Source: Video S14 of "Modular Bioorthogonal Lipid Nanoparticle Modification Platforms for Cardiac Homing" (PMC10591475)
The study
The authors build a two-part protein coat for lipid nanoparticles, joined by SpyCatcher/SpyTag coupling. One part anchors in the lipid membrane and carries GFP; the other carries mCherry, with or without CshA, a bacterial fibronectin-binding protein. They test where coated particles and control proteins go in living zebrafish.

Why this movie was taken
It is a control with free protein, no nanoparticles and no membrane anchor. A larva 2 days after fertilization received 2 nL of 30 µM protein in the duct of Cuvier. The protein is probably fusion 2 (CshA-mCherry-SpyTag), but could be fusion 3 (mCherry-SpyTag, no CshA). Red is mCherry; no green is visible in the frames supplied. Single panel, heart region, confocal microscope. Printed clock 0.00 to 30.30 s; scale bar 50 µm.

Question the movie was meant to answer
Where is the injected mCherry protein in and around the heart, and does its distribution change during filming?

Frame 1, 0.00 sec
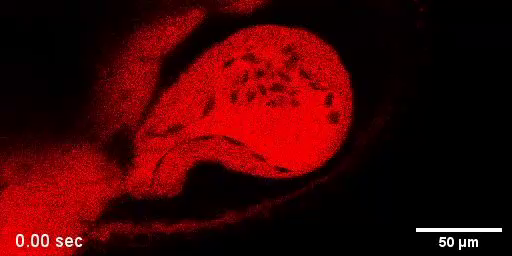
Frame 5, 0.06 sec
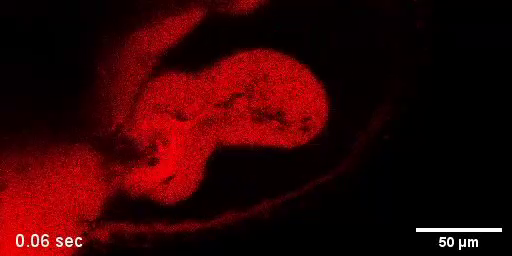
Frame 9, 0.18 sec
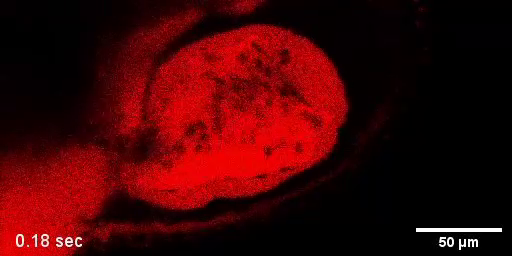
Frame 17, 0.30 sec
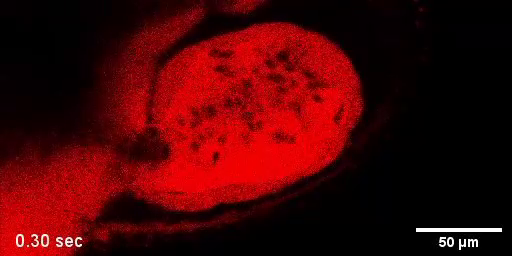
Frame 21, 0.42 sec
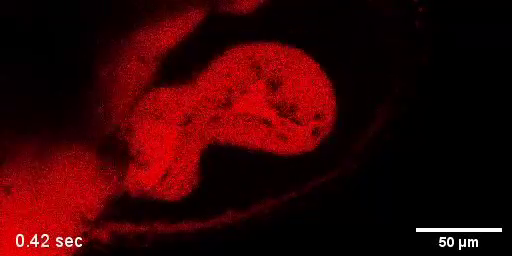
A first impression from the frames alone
The heart wall behaves like an unplanned bleaching experiment: it dims while the plasma stays bright, despite about 83 squeezes. Seen: at matched phase the layer has lost about 30% of its signal by the end (notes), while entering plasma stays bright; compare the squeezed chamber at 0.06 s with 22.50 s, or filling at 0.30 s with 30.30 s. The layer also thickens and thins strongly with every beat. Inference: illumination bleaches mCherry in the wall and flowing blood does not replace it within seconds. If the layer worked like a sponge exchanging fluid with plasma at each squeeze, tens of cycles should have refreshed it. It more likely deforms at nearly constant volume, or holds the protein by a slow endocardial barrier, steric trapping or binding. Selective dimming also argues that most of the wall signal is not blur from the bright lumen. The background asks only where the protein is, so this exchange rate is extra information. Plasma is near the display ceiling, which could hide some plasma loss.

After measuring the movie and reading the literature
Beating does not fully refresh heart wall protein
In three of four two-day-old zebrafish hearts filmed with a red protein in the blood, the laser faded the protein in the heart-wall layer by about a quarter to a third in 30 seconds while the flowing blood stayed bright, so 80 to 110 heartbeats did not fully renew the wall's protein from the blood.

First, what could not be tested: these files contain no laser-off recovery, local bleach, arrested heart or raw intensities. Slow exchange is therefore inferred from how the wall fades.

The fading itself is real. At the start the heart wall is nearly as red as the blood, divided from it by the thin dark endocardial line; thirty seconds later the wall is plainly dim and the blood bright. At matched phase the wall loses 26-27%, unclipped inflow plasma 9% and displayed lumen plasma 2%, the last compressed at the display ceiling. Fusion 3, unsaturated, shows wall -30% against plasma -8%, and the 1:2-particle heart 29% against 5%. The 1:3-particle heart does not show it: 19% against 18%, in a dim, noisy movie. The count is three of four hearts, one fish each. Without mCherry there is no distinct red layer.

Bleaching without full replacement explains this best. Fading starts with the first frame, the dim zone travels with the wall, and a presumably unperfused pericardial line loses 26% too. With the bleach rate left free, a one-pool model fits best at 1-2% renewal per beat in the three measurable hearts; 5% or more fits far worse. So the whole layer is not rapidly flushed by squeezing.

That number has limits. The wall fades to a floor of 62-65%. A second, quickly renewed pool, lumen blur or the dye's own kinetics could supply that floor, and the pericardial line levels off as well. What survives all of these is narrower: roughly a quarter to a third of the wall signal was lost and not restored over 80-110 beats.

Two parts of the reader's inference go beyond the data. Constant-volume deformation is not shown; the dimmed area changes with phase. Barrier, trapping and binding cannot be separated, though CshA binding is not required in the one fish tested without it. That is a caution for the paper, which ascribes fusion 2's brighter heart to fibronectin affinity: wall-to-plasma brightness starts near 0.77 for both proteins, though dose and display differ.

The paper does not mention the dimming or the layer. A review describes jelly thickening in systole; I found no beat-scale protein exchange measurement. The decisive test is a one-minute laser pause, then local bleaching in beating and arrested hearts, using inert dextrans.

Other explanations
1. Plasma falls equally but is hidden by saturation: about 3%. S17 is unsaturated and still shows wall -30% v plasma -8%.
2. Focus drift or heart displacement: about 4%. Same layer in 3 of 4 hearts and at both phases; small late shifts exist at the systolic edge.
3. Protein washing out of the wall rather than bleaching: about 5%. It would have to start with imaging in each fish, and the pericardial line dims alike.
4. Wall signal is only blur from the lumen: about 3%, since blur would track plasma. Blur may supply part of the floor.
5. Autofluorescence: about 3%. No distinct red wall layer without mCherry (S11).
6. Fast flushing of the whole layer by each squeeze: rejected at 5% or more per beat in a one-pool model, 3 of 3 measurable hearts.
7. Two pools, one flushed quickly and one trapped: open, perhaps 25%. It keeps the claim that some protein is not refreshed but breaks the 1-2% figure.
8. CshA-specific binding: not needed (S17, one fish).
9. Steric trapping, endocardial barrier or non-specific binding: not separable here.

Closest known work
Nearest opened: PMC6463132 (passages read), review of cardiac jelly as a hydraulic skeleton, thickest at end-systole. Same: large cyclic thickening. Differs: chick OCT/histology and mechanics; no tracer or exchange in the passages read. Left as new: evidence that a blood-borne protein inside such a layer is not fully refreshed over about 80-110 beats.
PMC10591475 (opened): source; no dimming, wall layer or exchange.
PMC8752364 (passages read): zebrafish ECM layer at 26 hpf through the cardiac cycle; no blood tracer or bleaching in those passages.
PMC11266798 (passages read): contraction and cardiac ECM over days; no match for dextran, FRAP or photobleaching.
PMC3415426 and PMC3557157 (not opened; abstracts): FRAP with bleaching during capture, and FLIP; the general principle is known.
Nine searches of titles and abstracts of open papers found no beat-scale exchange measurement.

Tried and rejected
Mask-overlap phase matching failed in systole. Moving edge band replaced by fixed regions. In-plane area as a constant-volume test: area was not constant, and the test is inconclusive. Plateau as a true exchange rate: rejected, because the pericardial line levels off too. My earlier wording 'at most about 2% per beat' was narrowed, because a two-pool wall escapes it. My earlier count of S8 as a repeat was withdrawn; its model fits are uninformative, with residuals near 7 and a slight preference for fast exchange. S17 'still' and 'peri' regions lie in faint pericardial fluid (-12 to -14%) and are not a static control. Wall/plasma ratio near 0.77 in S14 and S17 as evidence against CshA binding: suggestive only, S14 plasma is compressed and there is one fish each.

